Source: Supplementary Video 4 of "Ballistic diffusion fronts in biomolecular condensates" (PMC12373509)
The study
The authors make micrometre-sized condensates from long synthetic single-stranded DNA, add short complementary DNA strands ("invaders"), and study how these are transported into the condensates. No cells are filmed.

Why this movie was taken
Most condensates in the study have a core and a DNA shell. This one tests a shell-free ("membraneless") sticker–spacer type made of p(A20-m-XL)n: adenine-rich DNA with m barcodes, which bind the invader, and self-complementary palindromic XL domains, which act as crosslinks. Green is the invader m*-Atto488; the polymer is not described as labelled. The matching figure gives 3 µM invader and 50 mM MgCl2; imaging is confocal, at room temperature, with focus readjusted to the central plane before each image. Layout: heading and explanatory drawing on top (not data); bottom left, the time-lapse with clock (h:min:s, 00:00:00 to 01:15:00), red sampling line and 10 µm scale bar; bottom right, a complete kymograph along the radial direction (ΔX −6.5 to 8 µm, 0–75 min), with a moving red time marker.

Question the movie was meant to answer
How are the invader signal and the condensate's size distributed and changed, if at all, over time in a condensate without a shell?

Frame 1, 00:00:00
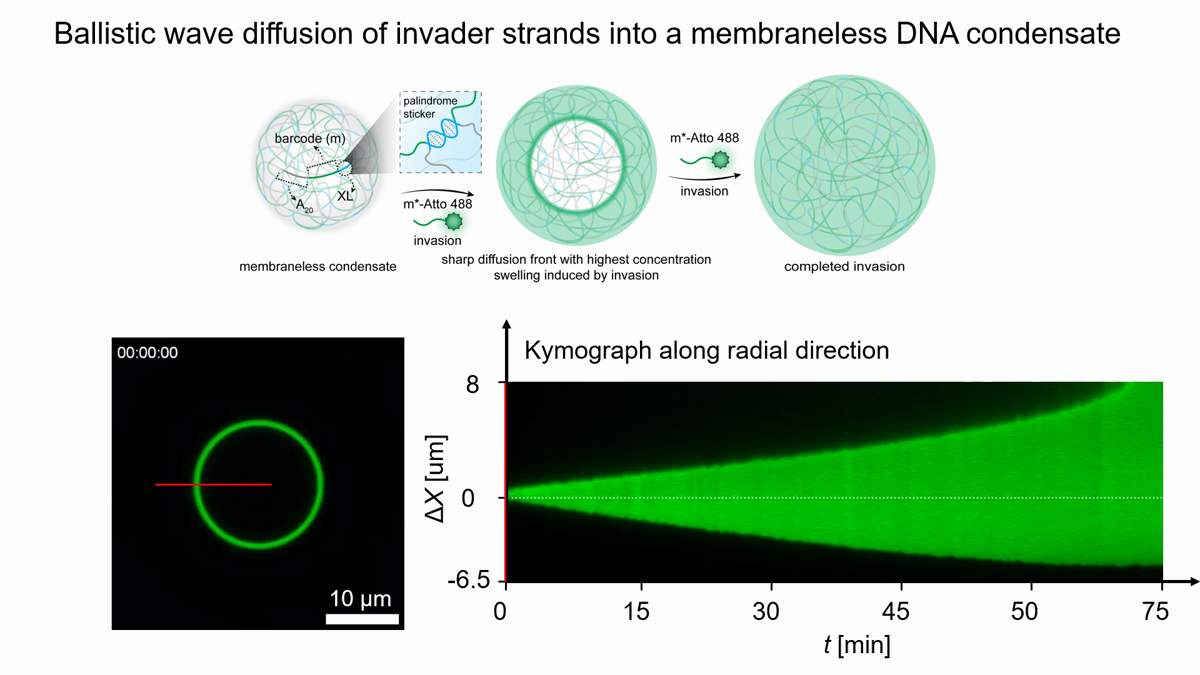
The system is a cell-free droplet of long synthetic single-stranded DNA, held together without a shell. Its palindromic XL domains pair with one another as stickers, while A20 stretches act as flexible spacers and the m barcodes remain available for binding. Magnesium at 50 mM screens the phosphate charges and helps these chains stay condensed. The short invader m*-Atto488 is complementary to m, so it should hybridise with the barcodes without needing to break the XL crosslinks. If binding is fast and nearly irreversible, each arriving strand should be caught at the first free barcode, and the interior should fill behind a reaction front rather than by a gradual haze. The new duplexes add mass and charge and are stiffer than single strands, so the network may also swell. The experiment tests both without a shell to gate entry.

At clock zero, invasion has just begun: invader occupies only a thin, even rim, just under 1 µm wide, around a condensate about 17.5 µm across. This rim is probably hybridised outer polymer, not a membrane. The dark core is presumably packed with unlabelled DNA whose barcodes remain free. The surrounding solution looks dark because its dilute invader is far dimmer than invader concentrated on barcodes. The uniform rim suggests equal access from all sides.

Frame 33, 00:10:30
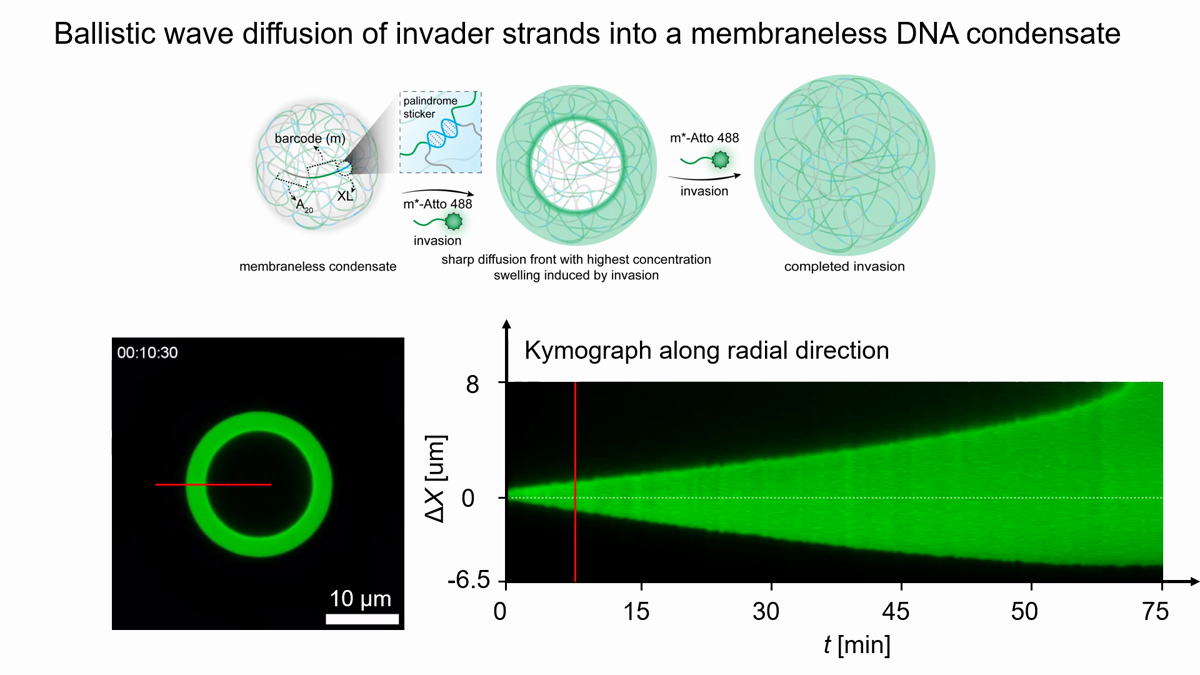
The condensate is taking up invader behind a sharp front while its invaded layer swells outward. The labelled layer has thickened steadily from about 1 to nearly 3 µm. The still-dark core has narrowed from roughly 16 to 14.5 µm across, while the whole condensate has widened from about 17.5 to 20 µm. Invader is brightest right at the core's edge, a little above the rest of the layer, so the highest concentration travels with the front. This fits capture at the first free barcodes: once the outer ones are occupied, later strands pass through and bind deeper, in polymer that is probably not yet fully swollen. Simple diffusion without binding should instead have spread a haze into the core, with most invader at the outside.

If the droplet is spherical and its core is not being compressed, the invaded layer gained about three times the volume the core lost. Duplex stiffness, added charge and water uptake probably expand the network. The outline stays round, so enough XL contacts seem to persist or re-form to hold it together. The steady thickening suggests the swollen layer barely slows incoming strands, probably because it is open and largely saturated.

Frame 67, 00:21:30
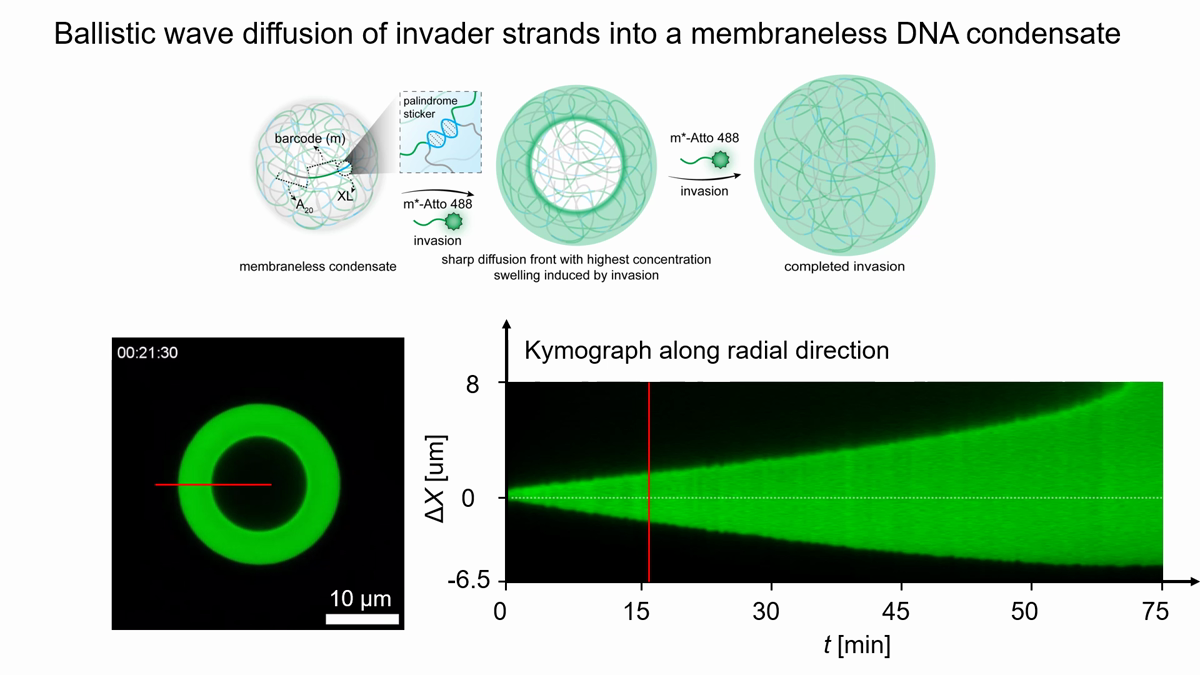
The invader front keeps advancing at a nearly steady pace, converting the packed core into swollen, hybridised network. The labelled layer has grown from just under 3 to about 4.5 µm, while the still-dark core has narrowed from about 14.5 to 13 µm across. If diffusion through the layer set the pace, a thicker layer should have slowed thickening noticeably. Instead, it remains near 0.17 µm per minute, judged by the clock because the kymograph marker lags it. The limiting step is therefore probably at the front, perhaps entry into the dense core or loosening of its network, though steady supply from solution could also contribute.

The condensate has widened from about 20 to 22 µm. Assuming a sphere and an uncompressed core, its invaded layer now fills about two and a half times the volume that polymer occupied at clock zero, up from about two. In this interval it gained about four times what the core lost, more than the threefold gain before, so polymer invaded earlier is probably still swelling. Its nearly even signal suggests similar invader density throughout the layer, and its round outline implies that the XL network still holds together.

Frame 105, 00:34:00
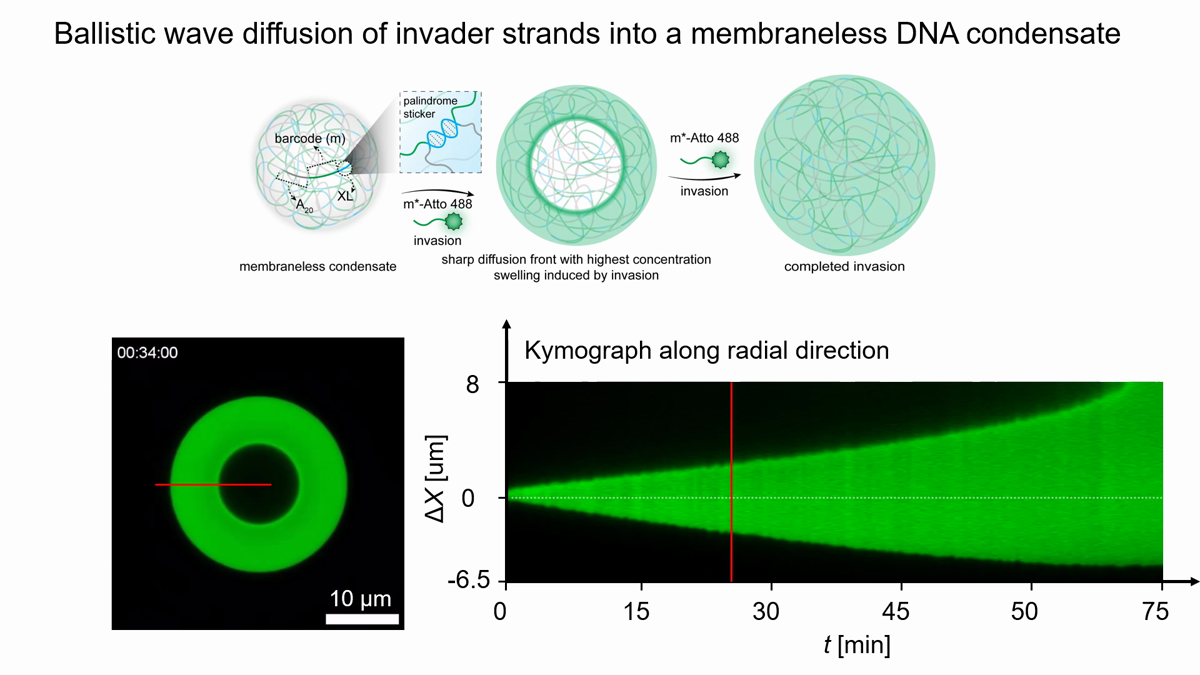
The condensate is still filling behind a sharp front, with about half of the layer's growth coming from inward invasion and half from outward swelling. The dark core has narrowed from about 13 to 11 µm, while the whole condensate has widened from roughly 22 to 24 µm. The invaded layer is now about 6.5 µm thick, still growing near 0.17 µm per minute. Assuming a sphere, it gained nearly five times the volume the core lost, against about four in the previous interval. Newly invaded polymer alone need not account for that, so older hybridised network is probably still relaxing outward as XL contacts rearrange, or is released as the stiff core it surrounds shrinks.

Invader is slightly brighter at the core's edge, with a dimmer band behind it. Freshly hybridised polymer there may still be densely packed before swelling dilutes it. Dilution cannot be the whole story, because the older, outer part of the layer is at least as bright as the edge; barcodes may still be filling there, or the band may be partly optical.

A shrinking spherical core needs fewer strands per micrometre of advance, which could partly hide a slowdown from diffusion, so the early steady thickening is stronger evidence for front-limited invasion than this interval.

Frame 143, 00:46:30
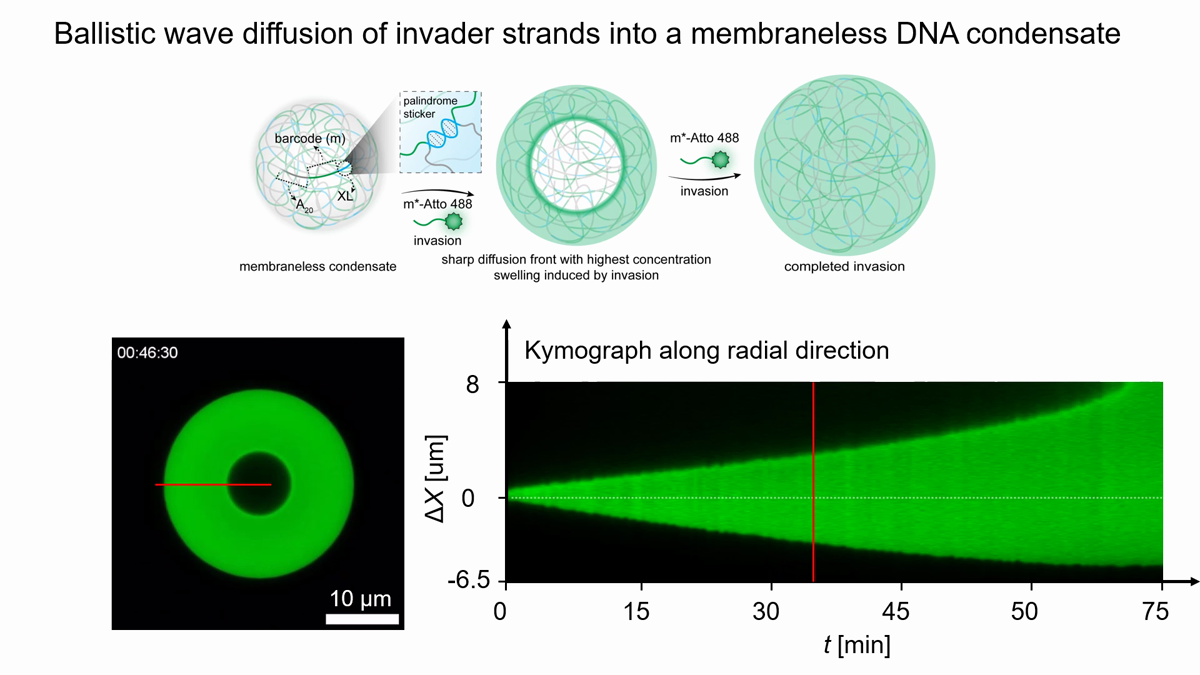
The condensate keeps swallowing invader at its inner front, and inward invasion now outpaces outward swelling. The dark core has narrowed from about 11 to 8.5 µm, the whole condensate has widened from about 24 to 26 µm, and the invaded layer has thickened to about 8.5 µm, still near 0.16 µm per minute. The front has quickened slightly, to about 0.09 µm per minute, while the outer boundary has slowed to about 0.07, so the even thickening is a sum of two changing speeds.

Assuming a sphere, the layer gained about six times the volume the core lost, continuing the rise seen earlier; overall it fills about 3.3 times the volume its polymer held at clock zero. Older polymer is probably still relaxing outward as XL contacts rearrange, though flattening on the glass would exaggerate the ratio.

The front remains sharp and very slightly brighter at the core edge, so free barcodes there still seem to trap arriving strands. Its advance alone does not discriminate well here, because in a shrinking core both front-limited and diffusion-limited supply can sustain this pace.

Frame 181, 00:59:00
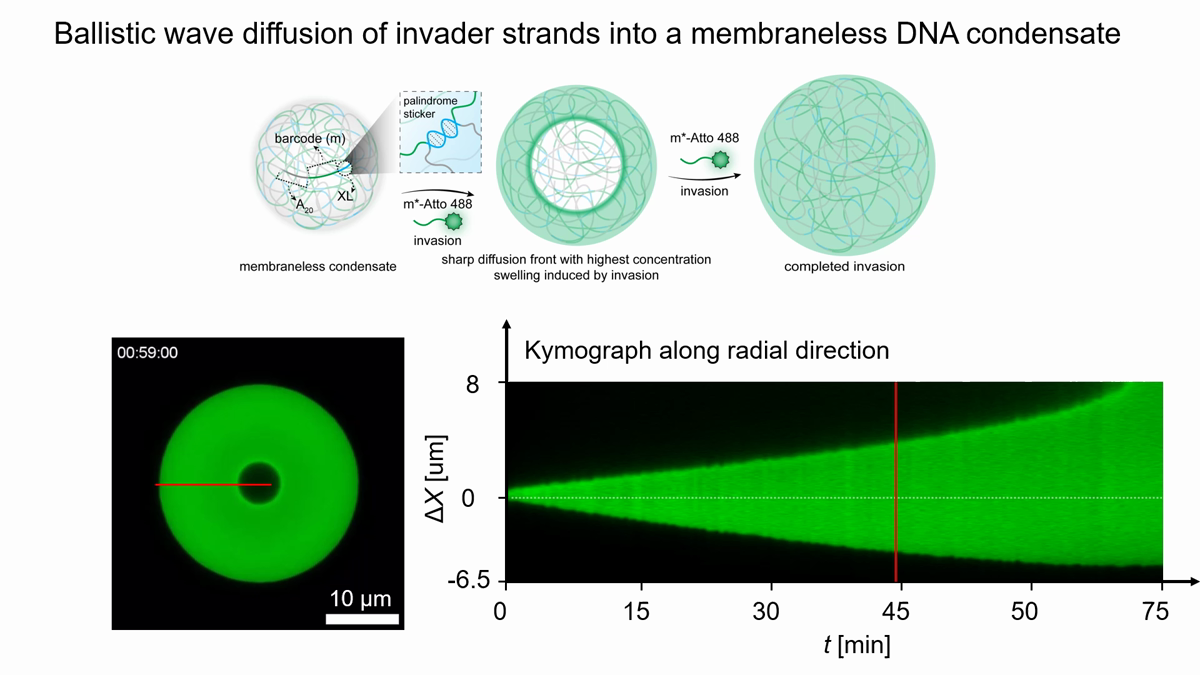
The invader front speeds up further as it converges on the remaining core, while outward swelling slows. The dark core has narrowed from about 8.5 to between 5 and 5.5 µm, with its edge advancing near 0.13 µm per minute rather than about 0.09. The whole condensate has widened only from about 26 to 27 µm. Their opposing changes keep layer thickening near 0.17 µm per minute, hiding the acceleration.

A smaller core has fewer free barcodes per micrometre of depth, so each captured strand probably moves the front farther even as the volume invaded per minute falls. A purely local step at the front would predict a constant speed, so supply through the swollen layer probably contributes, although swelling stress could also loosen the core.

Assuming a sphere, the layer gained nearly seven times the volume the core lost, so older hybridised network still appears to be relaxing. Its outermost, oldest zone has become slightly dimmer than the middle of the layer, as continued dilution there would produce, although the optical section near a curved edge could contribute. The core's edge remains sharp and slightly bright, consistent with continued capture there. A faint signal now reaches the core centre; it may be out-of-focus light from invaded polymer above and below, so it is not good evidence for invaders running ahead.

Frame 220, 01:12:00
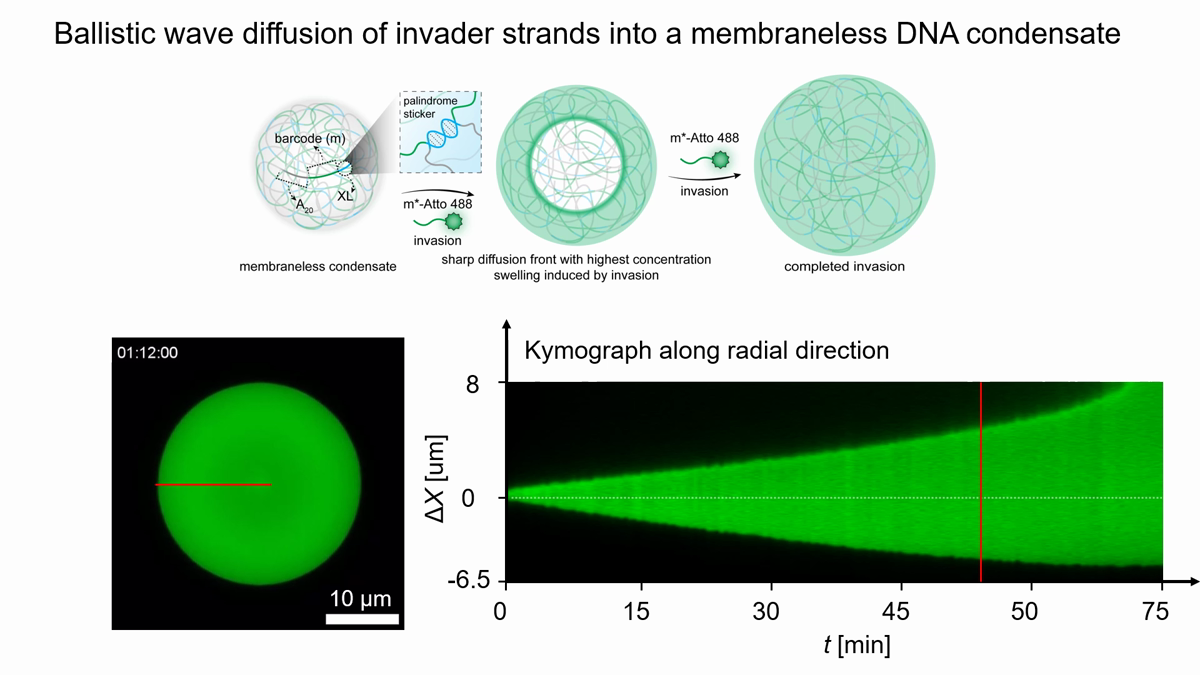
The invader front has closed on the centre, leaving no unlabelled core. It sped up as it converged: the core shrank from between 5 and 5.5 µm to about 3 µm across by 01:06:00 and about 1.5 µm by 01:09:00, was a speck at 01:10:30 and was gone by 01:11:30. Its edge moved near 0.17 µm per minute at first and roughly 0.3 at the end. Core cross-sectional area fell almost evenly with time, as supply-limited filling of a shrinking core could produce, but it had done so through most of the past hour, so this does not show that the limiting step has changed. In other swelling polymers with a steady sharp front, faster uptake at the end has been explained by penetrant tails ahead of opposing fronts overlapping near the centre [PMC5312762]; that, or loosening of the last dense polymer, could contribute here.

The bright edge of the front converged with it: as the core vanished, a small brighter spot took its place, and by 01:12:00 it is already fading into the broader, dimmer inner zone. This supports freshly invaded polymer being packed more densely and then diluted as it relaxes.

The condensate widened only slightly, to about 27.5 µm, so swelling nearly stops as fresh polymer runs out. Assuming a sphere, it now holds nearly four times its volume at clock zero, still round, so XL contacts probably persist or re-form.

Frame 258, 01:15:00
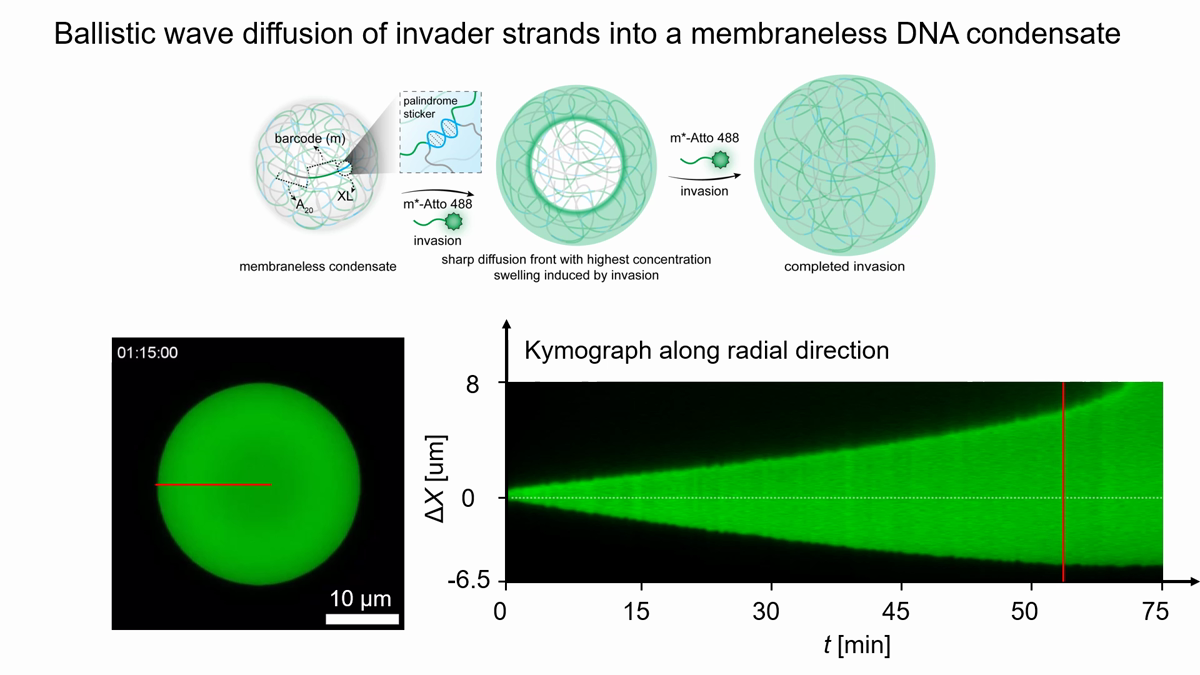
The condensate has reached an apparent endpoint: invader now labels the whole network, and swelling has stopped within what can be resolved. Diameter stays near 27.5 µm between 01:12:00 and the last clocked image at 01:15:00. The one change is at the centre, where the faint bright spot left by the converging front fades within about two minutes, leaving a smooth, slightly dim middle. The last invaded polymer probably relaxes and dilutes its invader in that time, or loosely held invader spreads outward. Outer growth flattened during roughly the last 15 minutes, so the older hybridised polymer had probably nearly relaxed by then; three minutes is too short to exclude slow residual swelling.

The complete kymograph (its tick marked 50 sits where 60 belongs) shows the inner front advancing almost straight, without early slowing, then curving sharply as it reaches the centre. Diffusion through the growing layer alone would make the front fast at first and then slow it. Resistance at the front, where dense polymer must be opened or filled, fits the early part better, with convergence on a shrinking core shaping the end.

The slightly dim middle means full barcode occupancy there is unproven. The round, sharp outline suggests the XL-linked network remains condensed at nearly four times its volume at clock zero, assuming a sphere.

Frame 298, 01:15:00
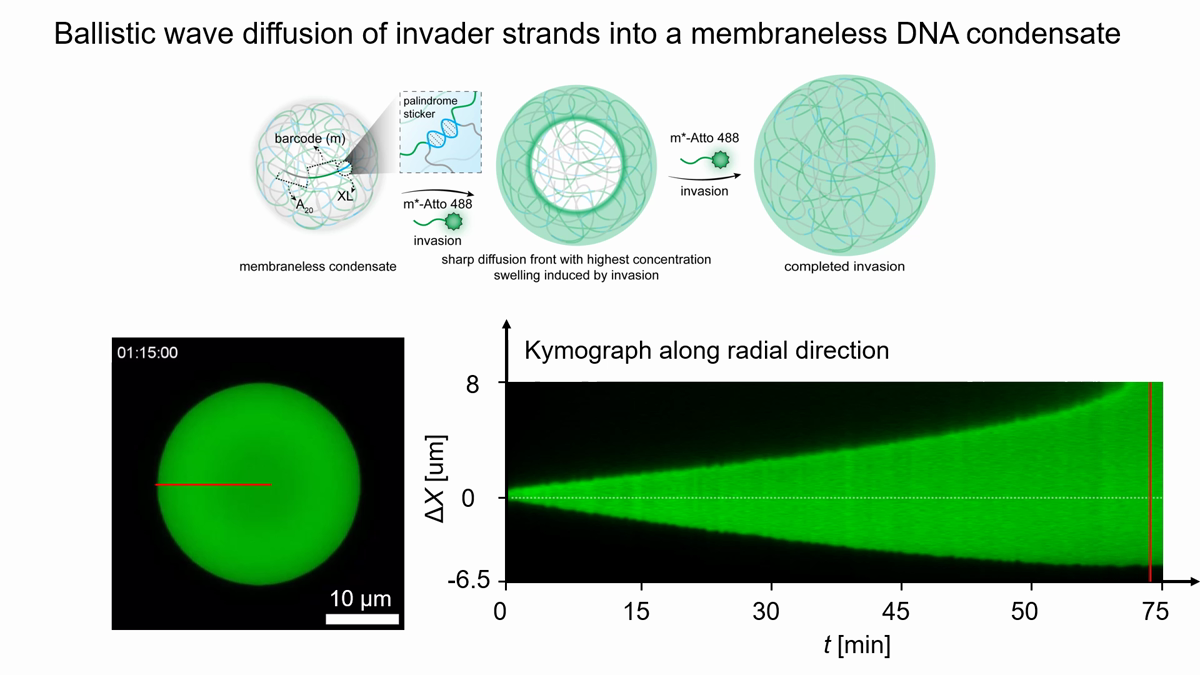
The condensate gives no new evidence here: the clock and image are held at 01:15:00 while only the kymograph's time marker moves on. The lack of change therefore says nothing about longer-term stability, or about whether the slightly dim centre would later fill.

The finished kymograph separates two speeds. Measured from the starting surface, the front moves inward at roughly 0.08 µm per minute early, about 0.15 around an hour, and faster just before closing near 71 minutes. Measured from the moving outer surface, the invaded layer thickens almost linearly, near 0.17 µm per minute for the first hour, because early swelling and late inward acceleration compensate. Convergence alone would not accelerate a front limited purely by a local step, because its speed would not depend on core size. Resistance at the front or limited supply from outside could prevent the rapid start expected from diffusion through a thin layer, with transport to a shrinking core producing the late acceleration. Loosening of the core remains possible.

Overall, without a shell, invader occupies the network by a sharp inward front while swelling drives the outer boundary outward, levelling off after about an hour.

